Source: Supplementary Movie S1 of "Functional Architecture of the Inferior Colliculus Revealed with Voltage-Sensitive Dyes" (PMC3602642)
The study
The authors stain brain slices of the rat or mouse inferior colliculus (IC), an auditory midbrain centre, with a voltage-sensitive dye, stimulate the incoming nerve tract (lateral lemniscus, LL) electrically, and image the evoked activity.

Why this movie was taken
It records the response to a single LL shock in a 150 µm thick transverse slice (rat, postnatal day 21), a plane that keeps connections between sound-frequency layers. The dye NK3630 changes light absorbance with membrane voltage; signals come from a 464-element photodiode array (5x objective), shown as pseudocolour over a grey photograph of the slice. The colour bar runs from blue/violet (low) to red (high, depolarised). White and grey brick outlines mark two pixel groups, described as examples from ventral and dorsal areas; their signals are the white and grey traces below, with a red dot as time cursor and a 10 ms bar. Frames are probably about 0.6 ms apart (about 60 ms in all). The display gain and the slice orientation in the frame are not stated for the movie.

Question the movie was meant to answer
Where in the slice does activity appear after one shock, and how does it change over space and time?

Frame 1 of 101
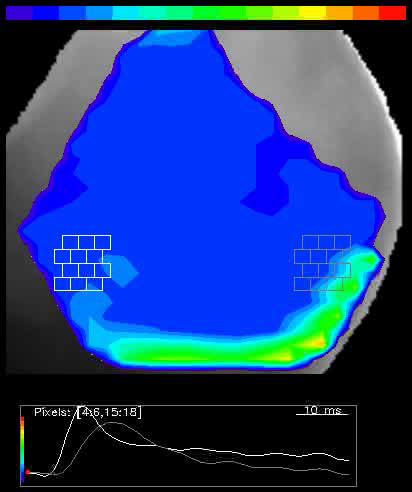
The inferior colliculus gathers ascending auditory input. Lateral lemniscus axons from the cochlear nuclei, superior olive and lemniscal nuclei bring excitation (glutamate) and inhibition (GABA, glycine) to its neurons. In the rat central nucleus, disc-shaped cells and incoming fibres form layers, each tuned to a band of sound frequencies, from low dorsolaterally to high ventromedially [PMC6449351]. Stellate cells and local axon collaterals link the layers, and this transverse slice keeps many of those links. At P21 the rat already hears, so the circuit is fairly mature. One shock will fire many lemniscal axons together, testing whether excitation stays near the input or spreads through local synapses. The dye reports the summed voltage of axons, dendrites and cell bodies, not single-cell spikes; in hippocampus, with this dye and the same kind of array, astrocytes taking up glutamate also contribute [PMC4455916].

The network is now at rest: the time cursor sits at the start of both traces, and nearly all the tissue, including both sampled groups, lies near the low end of the scale. The strong band precedes either group's evoked rise. It follows the border of the detector field, and beside the dorsal group tissue continues beyond it, so it is probably an artefact of the outer detectors or of movement rather than depolarisation. The pre-drawn traces show the white group rising first and the grey group later and more slowly, which could mean spread between areas; the map must test this.

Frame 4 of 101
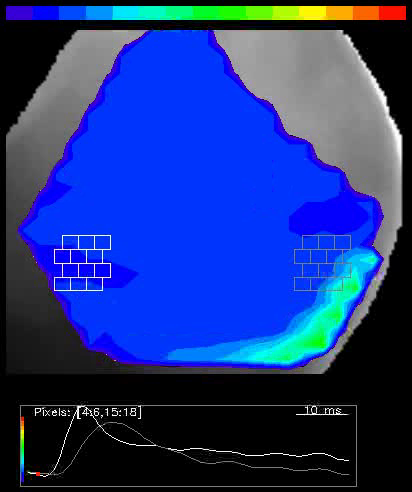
The collicular network has not yet mounted a response: over about 2 ms neither sampled group depolarises, and the tissue between them stays near baseline. The shock is not marked, so either it has not been delivered or its volley has not yet depolarised enough membrane to register.

The marginal signal fades steadily, first on the ventral group's side, and lingers beside the dorsal group without moving inward. That fits the artefact reading, since a synaptic wave should invade neighbouring neuropil, although a decaying earlier response cannot be excluded. Any later dorsal signal along this margin therefore needs care.

The ventral group ends one colour step lower, matching the small dip in its trace before the rise. Lemniscal GABA and glycine axons could in principle hyperpolarise cells directly, but similar one-step patches come and go elsewhere, so baseline drift or noise is likelier than inhibition.

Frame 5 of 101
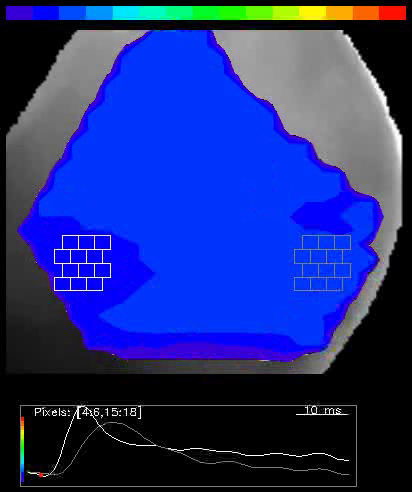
The collicular network is still waiting for its excitation. Neither sampled group has depolarised, and the neuropil between them is unchanged.

The marginal signal beside the dorsal group has collapsed from mid-scale to baseline in one frame, about 0.6 ms, and part of that margin now sits at the bottom of the scale. The earlier note's "fades steadily" therefore does not hold to the end. Synaptic depolarisation summed over many dendrites normally decays over several milliseconds, and a brief axonal volley would not linger this long before vanishing, so the abrupt loss strengthens the artefact reading.

Around the ventral group, the slightly lower patch has widened to cover the whole group and adjoining tissue, matching the trace's trough. Its coherence makes random pixel noise less likely, but the drop is only one colour step and the artefact-prone margin falls too. Shared drift is probably enough to explain it; early GABA or glycine inhibition is possible but unproven.

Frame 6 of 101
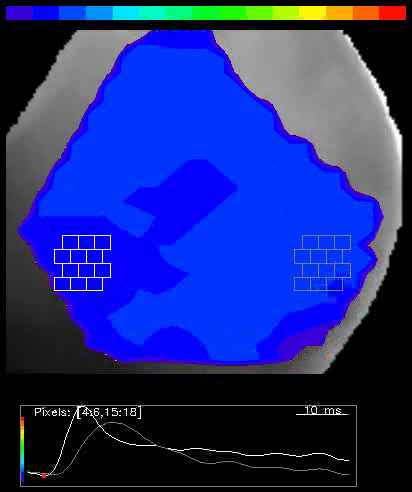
The collicular network still shows no excitation. Both sampled groups stay near baseline, and the ventral group sits at the trough just before its trace turns upward, so lemniscal input has not yet depolarised enough membrane to register.

The slightly lower signal now reaches from the ventral group into the middle of the slice, where a separate patch has appeared within one frame. Along the artefact-prone margin, the lowest values have shrunk to the corner below the dorsal group. The margin is partly recovering while the interior patch grows, which weakens the earlier suggestion of one shared drift.

Early inhibition remains possible, but the change is still one colour step. Direct GABA or glycine input would also be expected to arrive at about the same time as direct excitation, not clearly ahead of it. Small local baseline shifts, or an undershoot from smoothing ahead of a steep rise, are probably enough to explain it.

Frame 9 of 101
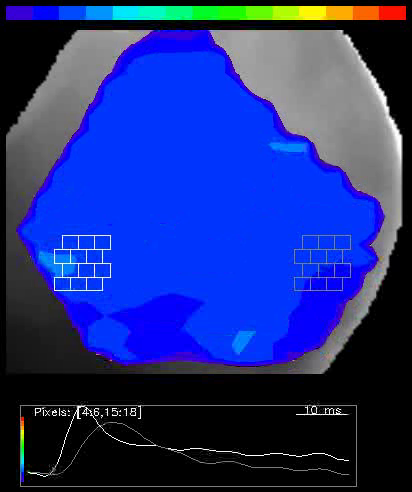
The lemniscal input is now beginning to excite the colliculus. Within about 1.8 ms, the outer part of the ventral group returns from its trough to baseline and then rises one colour step above it, with neighbouring tissue toward the border of the imaged field, as its trace turns upward. Glutamate release onto AMPA receptors probably contributes, but the dye cannot separate the first EPSPs from spikes in the incoming axons. The onset on the outer side suggests that fibres arrive from that direction. However, this border is where the detectors end, not necessarily the slice edge, so the fibres' entry and the stimulus site may lie outside the view.

The dorsal group stays at or slightly below baseline, so no spread is visible yet. Two other one-step patches, isolated near other margins, could still be noise.

The low interior patch first reached farther toward the dorsal group, then vanished as ventral depolarisation began, leaving low signal mainly along the lower margin. Early inhibition overtaken by excitation would fit, but so would baseline drift or a smoothing undershoot.

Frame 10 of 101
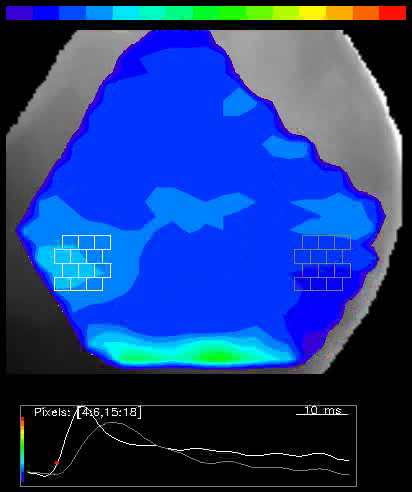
The lemniscal volley is now recruiting a broader ventral population. Within about 0.6 ms, the ventral group's outer core rises two colour steps above baseline, surrounded by a one-step halo reaching inward, as its trace enters the steep rise. EPSPs evoked nearly together along branching axons probably sum here, with spikes adding. The strongest signal stays toward the border of the imaged field, which fits fibres arriving from that side but does not locate where they enter the slice.

A one-step arm extends from the halo into mid-slice. Spread toward dorsal tissue is possible, but a similar patch appears just above the dorsal group at the same moment, so neither patch is yet a wavefront. The dorsal group itself has not depolarised.

The lower margin jumps in one frame to mid-scale, above the ventral group, with baseline tissue between them. Direct axonal activation is possible, but this margin was already flagged as artefact-prone, so the abrupt, border-bound band is probably not ventral activity spreading.

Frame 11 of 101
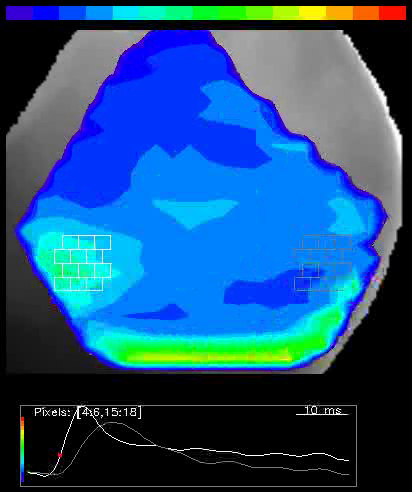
Depolarisation is now strengthening at the ventral input and beginning across the middle of the colliculus. Within about 0.6 ms, the ventral group climbs roughly two more colour steps and its halo widens inward, as expected if near-synchronous EPSPs and spikes sum on the steep part of its trace.

The mid-slice patch and the one just above the dorsal group, earlier left as possible noise, both rise another step in place, and most tissue between the two groups gains one step. Near-simultaneous onset fits branching lemniscal axons reaching many layers in parallel better than a slow relay through successive synapses. The tissue toward the far apex stays largely at baseline, which argues against a uniform light fluctuation.

Most of the dorsal group gains a step or two from baseline or below, though its trace has barely turned upward. The artefact-prone band intensifies and rounds the corner to the group's outer edge, so onset there should be judged from inner pixels, part of which remain at baseline.

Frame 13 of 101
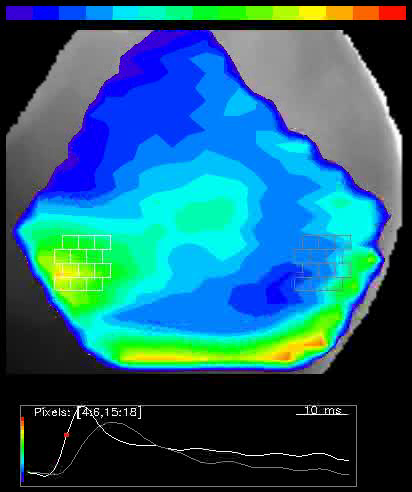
Lemniscal excitation is now strong across the ventral colliculus and is engaging the middle of the slice as a second focus. Within about 1.2 ms the ventral group climbs from roughly a quarter to over half of its trace's peak, strongest at its outer, lower edge. AMPA-receptor EPSPs on many cells are probably summing there, with the first postsynaptic spikes adding.

The mid-slice patch gains about two steps and merges with the ventral halo, yet keeps its own maximum. Passive spread from the ventral site should only weaken with distance, so this supports direct lemniscal branches reaching mid-slice, perhaps reinforced by local collaterals.

The dorsal group lags. Its outer pixels rise with the suspect margin, but its inner rows have not risen further and its lower inner corner drops a step. The earlier dorsal gain was therefore not a secure onset. Early inhibition could hold this corner down, but tissue near the apex also falls, so drift remains plausible.

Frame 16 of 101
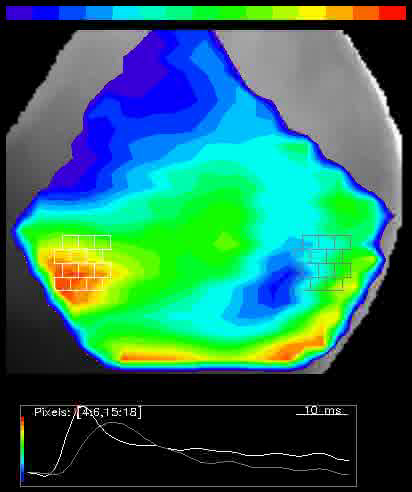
Ventral excitation is nearing its maximum while the dorsal colliculus joins in. The ventral group climbs almost to its trace's peak within about 1.8 ms, so EPSPs and spikes are probably at their most synchronous there. The lower margin changes less and so does not simply follow this synaptic rise, although it already lies near the top of the colour scale.

The mid-slice focus gains about three steps, and its maximum moves toward the dorsal group. This suggests that later input is reaching more dorsal layers, through slower lemniscal branches, local collaterals or both. The patch above the dorsal group also rises, and the gap between them fills in.

The dorsal group now has a securer onset: its upper and inner pixels rise, and its trace is near one-third of its peak. A pocket at its lower inner corner stays low as its surroundings depolarise, so activity does not arrive as one straight front. Local inhibition could hold the pocket down, but sparse input or poor staining would look similar. The apex's ventral-side edge and the flank above the ventral group fall further, against the general rise; inhibition is possible there, but drift or movement could do the same.

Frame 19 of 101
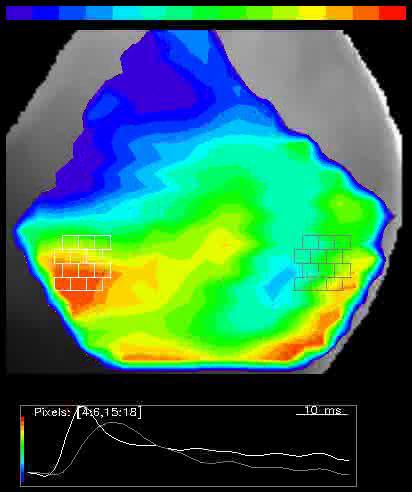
The ventral colliculus reaches its peak while excitation is still building deeper in. The ventral trace flattens over about 1.8 ms, probably because the synchronous EPSPs have crested and potassium currents, perhaps with GABA inhibition, now balance them. The ventral core has reached the highest level the map shows, so the map alone could not reveal a further rise and the trace must time the peak.

Tissue between this site and the mid-slice focus gains two to three steps, filling in from both ends into one continuous band. That fits local collaterals recruiting neighbours on top of direct lemniscal input better than a single advancing front, though slower lemniscal axons could also contribute.

The dorsal group climbs to nearly two-thirds of its trace's peak. The low pocket beside it shrinks from its borders and rises about two steps, at least as much as its surroundings. Poor staining should weaken a signal without delaying it, so that explanation is now less likely; late input, or early inhibition being overcome, fits better. The apex's ventral side and the flank above the ventral group sink further, so either drift or true hyperpolarisation remains possible there.

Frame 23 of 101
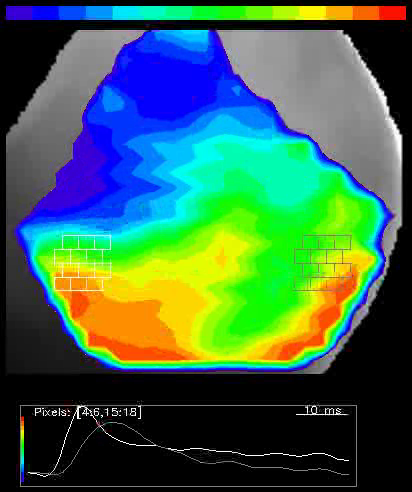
The ventral input site is now repolarising while excitation shifts to neighbouring and dorsal circuits. The ventral group's trace loses about a quarter of its peak in roughly 2.4 ms, with its upper rows falling first. Synchronous AMPA-receptor EPSPs and spikes are probably ending, with potassium currents and perhaps GABA or glycine inhibition speeding the fall. Tissue between this group and the lower margin instead gains about two to three steps, so the decline is not slice-wide; local collaterals or slower lemniscal branches could be recruiting it.

The mid-slice focus peaks briefly and starts to shrink. The dorsal group nears its own maximum as the traces cross, and the once-low pocket gains about four steps, supporting late input or early inhibition being overcome.

This lower-side rise merges with the suspect margin, and the margin beside the dorsal group climbs along with that group, so the earlier view that the band is separate from synaptic activity no longer holds securely. The apex partly recovers while the flank above the ventral group widens its area at the bottom of the scale, where any deeper fall would be hidden. This argues against one uniform drift, though local hyperpolarisation remains unproven.

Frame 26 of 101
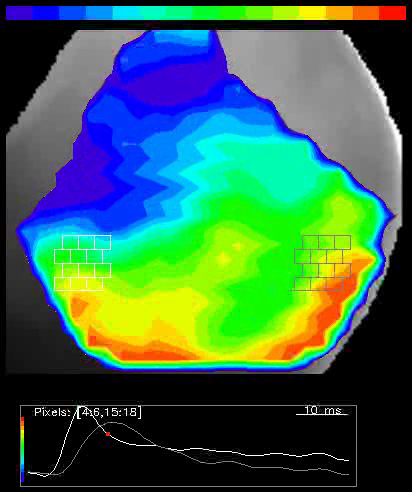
Excitation is now waning in the ventral and middle colliculus while the dorsal circuit holds at its peak. Over about 1.8 ms, the ventral group's trace falls from roughly three-quarters to under 60% of its maximum, but the fall is beginning to slow. Fast AMPA-receptor EPSPs and spikes have probably largely ended, leaving slower NMDA-receptor or recurrent excitation.

The tissue below this group, which rose late, now drops about two steps, so its extra activity was brief. The mid-slice focus shrinks in place by a step or two; it fades rather than travelling dorsally as a wave.

The dorsal group barely changes and its trace is flat at its crest, as expected if inputs with scattered latencies, or local collaterals, are prolonging its depolarisation. Its outer rows still adjoin the suspect margin, which stays high even beside falling ventral tissue, so slow activity and artefact remain mixed there.

The apex's earlier recovery does not last: a band there sinks one step below baseline. That drop is too small to establish inhibition.

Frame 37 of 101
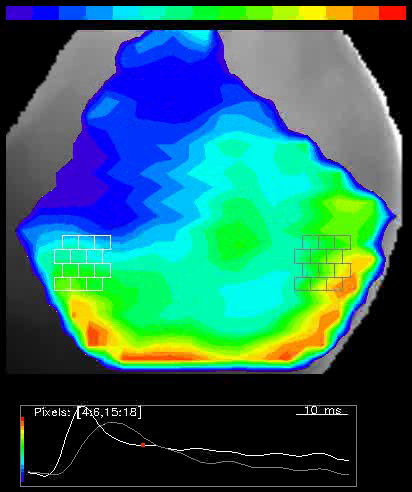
Fast excitation has largely ended in the ventral colliculus, leaving a slower, smaller depolarisation, while the dorsal circuit starts to repolarise. Over about 6.6 ms, the ventral group's trace falls from just under 60% to roughly 40% of its peak, then flattens. NMDA-receptor currents could sustain this plateau, since many collicular neurons have NMDA receptors active at rest [PMC10168349], as could recurrent collaterals. Slow glial depolarisation from potassium or glutamate uptake is another candidate, as found with this dye in hippocampus [PMC4455916].

The dorsal group holds about three-quarters of its maximum. The patch above it rises another step before declining, supporting later or more prolonged input here. The mid-slice focus loses about two steps in place, so it still shows no travelling wave.

The once-low pocket beside the dorsal group, late to depolarise, now falls below its surroundings again. Brief excitation cut short by local inhibition would fit, as would weak sustained input.

The lower margin loses only about a step while adjoining neuropil drops several. That revives doubt that it is purely synaptic, but parts of it lie at the top of the scale, where a larger fall could be hidden. The apex recovers about one step while the flank above the ventral group stays low; neither establishes inhibition.

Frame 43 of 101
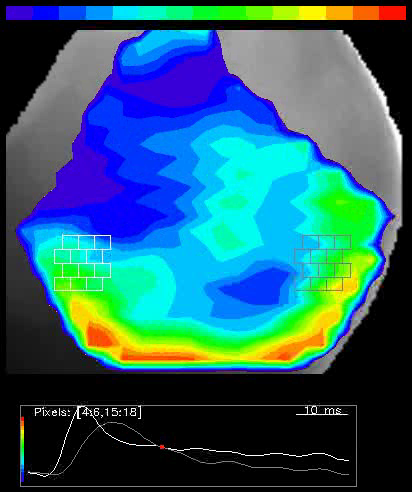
The dorsal circuit is now repolarising while the ventral group stays on its plateau. Over about 3.6 ms, the dorsal group's trace falls from about three-quarters to half of its peak, meeting the ventral trace, which holds near 40% of its own. Late dorsal EPSPs are probably ending, while NMDA-receptor, recurrent or glial depolarisation could maintain the ventral signal.

The pocket beside the dorsal group falls about three steps, to near baseline, and the decline widens into that group's inner pixels and toward mid-slice. This low area grows as neighbouring cells repolarise at different rates, so it need not be a travelling inhibitory wave. GABA inhibition could hasten repolarisation, but no clear undershoot shows it. The mid-slice focus again fades in place.

The margin does not behave as one. Beside the dorsal group it falls one to two steps along with that group, so part of its signal there is probably dorsal activity. Near the ventral group it stays at the top of the scale, where artefact may inflate the ventral plateau and a fall could go unseen. The apex's recovery does not last: a band drops one step while the tip rises slightly, again too little to show inhibition.

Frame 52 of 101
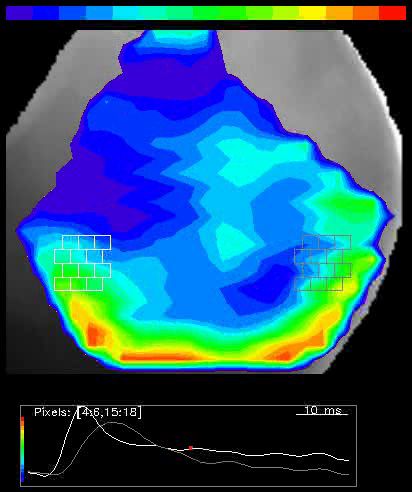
The dorsal and middle circuits keep repolarising while the ventral site holds its plateau. Over about 5.4 ms, the dorsal group's trace falls from about half to 30% of its peak, whereas the ventral trace stays near 40%. Staggered late EPSPs are probably ending dorsally, with leak and potassium currents returning cells toward rest. The margin beside the dorsal group again slips about a step with it.

The mid-slice focus loses one to two steps and splits into two weaker patches in place, so its cells probably share no single sustaining drive. The pocket beside the dorsal group drops about one more step, to pre-shock baseline or just below. A deficit this small needs no added inhibition.

Ventral persistence is less uniform than the trace implies: the halo just inside the group falls about a step or two, leaving the strongest signal in the rows next to the lower margin, part of which remains at the top of the scale. Local NMDA-receptor or glial depolarisation remains possible, but this weakens a widespread recurrent plateau and leaves artefact a serious contender. One-step dips above the ventral group and near the apex only fluctuate.

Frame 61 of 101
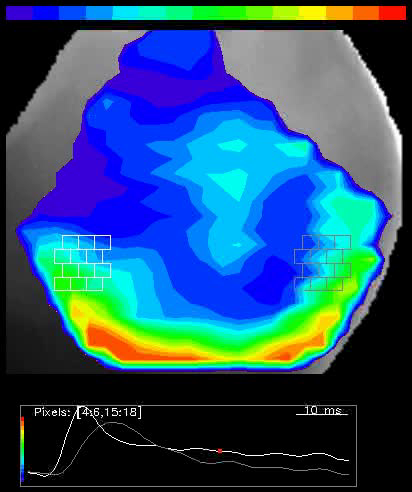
The colliculus is settling back toward rest, with the dorsal circuit's fast repolarisation now over. Over about 5.4 ms, the dorsal group's trace falls from about 30% to 20% of its peak and levels off, while the patch above it loses one to two steps. Late EPSPs have probably largely ended, leaving a small slow tail.

Tissue around the pocket beside the dorsal group drops about a step, but the pocket's core shrinks rather than deepens. The neighbours are converging on its level, as passive return toward rest would predict, so spreading inhibition is not needed. The mid-slice patches shrink in place.

The ventral trace slips only slightly, to about one-third of its peak, while the ventral part of the lower margin enlarges its area at the top of the scale. The margin beside the dorsal group loses about a step instead. A ventral margin rising as the neuropil repolarises strengthens the case that artefact contributes to this plateau, although slow glial depolarisation remains possible.

The low area on the flank above the ventral group first spreads, then retreats at its borders, while its core stays at the bottom of the scale; the apex tip falls about two steps. Fading hyperpolarisation could explain the flank's retreat, but drift could explain both.

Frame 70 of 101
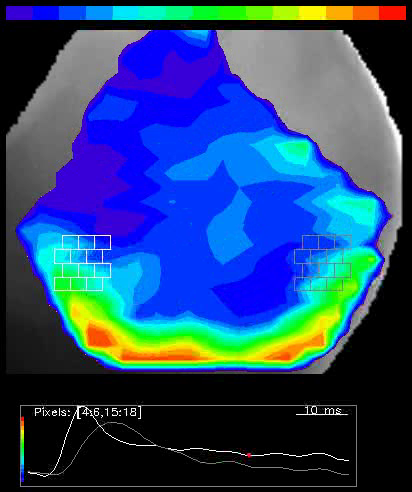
The middle of the colliculus is losing most of its remaining depolarisation as the network returns toward rest. Over about 5.4 ms the mid-slice focus drops one to two steps, with more of the fall in the later part of the interval, and breaks into weak remnants where it stood. Residual EPSPs or a slow glial tail are probably ending there.

The low pocket beside the dorsal group widens toward mid-slice without deepening, as expected if neighbouring cells converge on near-baseline rather than undergo new inhibition. The dorsal trace slips from about 20% to 15% of its peak, and the ventral trace from one-third to just over a quarter as its inner halo shrinks.

The low area on the flank above the ventral group, never clearly excited, spreads again, so its retreat was not a lasting recovery from hyperpolarisation, and shared drift may add to the decline elsewhere. The lower margin's highest area contracts slightly, so its earlier expansion is weak evidence for artefact; the ventral plateau's source remains unresolved.

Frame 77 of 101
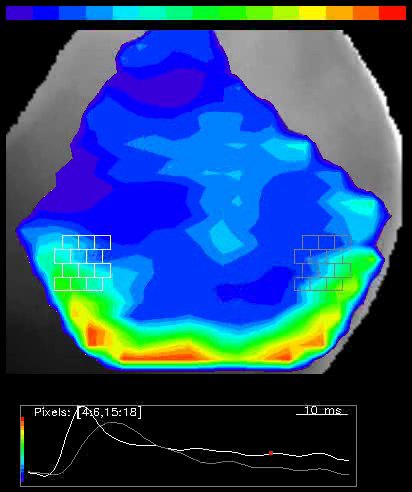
The network makes no further clear return toward rest; instead, a weak, broad rise replaces the recent decline. Over about 4.2 ms the mid-slice remnants gain about one step, first in their lower part, then widen upward and join. Late recurrent excitation through local collaterals could add a little depolarisation here. However, the low area on the flank above the ventral group, never clearly excited, retreats by about a step at its borders, and the pocket beside the dorsal group shrinks again, so slow shared drift is at least as likely. The previous note's "losing most of its remaining depolarisation" was therefore too strong, since part of that loss has reversed.

The two patches along the margin above the dorsal group instead slip about a step, as expected if their prolonged input is still decaying. The dorsal trace is nearly flat and the ventral trace rises only marginally, while the lower margin's highest area contracts slightly, so neither group shows a second response. The apex tip falls again as tissue below it recovers, so drift cannot be uniform.

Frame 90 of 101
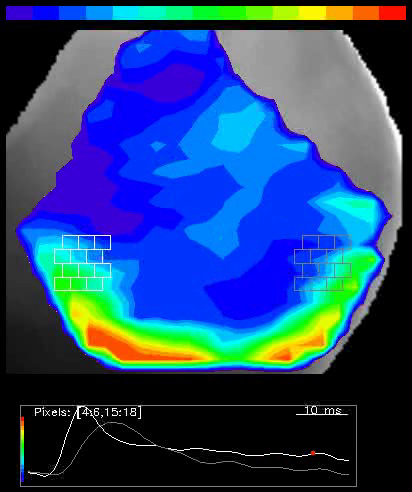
The colliculus shows no second response that spreads between the sampled groups; only a weak, patchy depolarisation remains and shifts its place. Over about 7.8 ms the mid-slice remnants strengthen briefly, then lose about a step. A separate patch between mid-slice and the apex, near the dorsal-side margin, grows steadily by one to two steps in the later part. Late polysynaptic excitation through local collaterals could drive it, but its size is close to earlier baseline fluctuations.

The lower margin changes most. Its centre falls two to three steps and divides the band, while its ventral part spreads at the top of the scale. A margin moving in opposite directions cannot be one steady artefact, yet neither change reaches the neuropil beside it as a synaptic response should. The low area on the flank above the ventral group also widens. Opposite changes exclude uniform drift, but not slight tissue movement, and do not establish inhibition.

Both traces dip slightly, then rise together. Their earlier responses were staggered, so this synchrony suggests shared noise more than relayed activity. The pocket beside the dorsal group nearly disappears, then returns wider. The patch above that group also dips and recovers, so the previous note's steady input decay there is no longer supported.

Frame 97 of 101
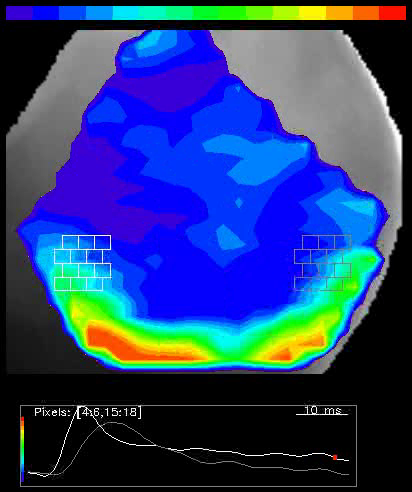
The colliculus ends with almost no evoked depolarisation outside the ventral group and the lower margin. Over about 4.2 ms the dorsal trace falls from roughly 10% of its peak to near its pre-shock level, and the patch above that group drops one to two steps, so late dorsal EPSPs have probably ended. The ventral trace slips from about 30% to a quarter of its peak, so a small slow NMDA-receptor or glial tail remains possible there.

The patch near the dorsal-side margin loses its core early, then shrinks along with the mid-slice remnants. This quick reversal, without spread, weakens the case for late polysynaptic excitation.

The low pocket beside the dorsal group widens across to the ventral halo, but by only one step. The low area on the never-clearly-excited flank also widens and both traces fall together, so shared drift probably adds to true repolarisation; inhibition is not needed. The apex tip changes little. The margin beside the dorsal group is still near mid-scale although that group is back at its pre-shock level, which favours an artefact or other non-synaptic contribution there.

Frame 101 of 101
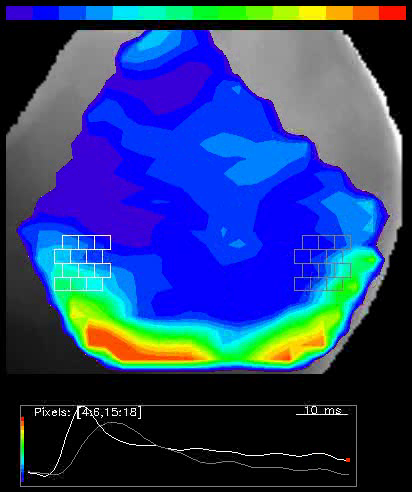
The colliculus ends the recording close to rest, with no second response. Over about 2.4 ms the dorsal trace reaches its pre-shock level, while the ventral trace slips from about a quarter to a fifth of its peak. Dorsal synaptic excitation has therefore decayed within the recording. A small NMDA-receptor or glial tail may remain ventrally, but the lower margin next to it, still at the top of the scale, could supply part of that signal.

The remaining changes are single steps. Patches below the apex join, and the ventral halo widens inward, partly reversing the low pocket's recent spread even as the group's own trace falls. This again fits baseline fluctuation better than recruitment or inhibition.

Overall, one shock excited ventral tissue first and mid-slice almost in parallel. Dorsal tissue reached half of its peak about 3 ms after ventral tissue, crested about 5 ms after it and stayed depolarised longer. This suggests branching lemniscal input plus slower or local connections. The flank above the ventral group sank while its neighbours depolarised and has stayed at the bottom of the scale since. Without a receptor blocker or a marked stimulus site, the movie cannot separate these routes or prove inhibition.

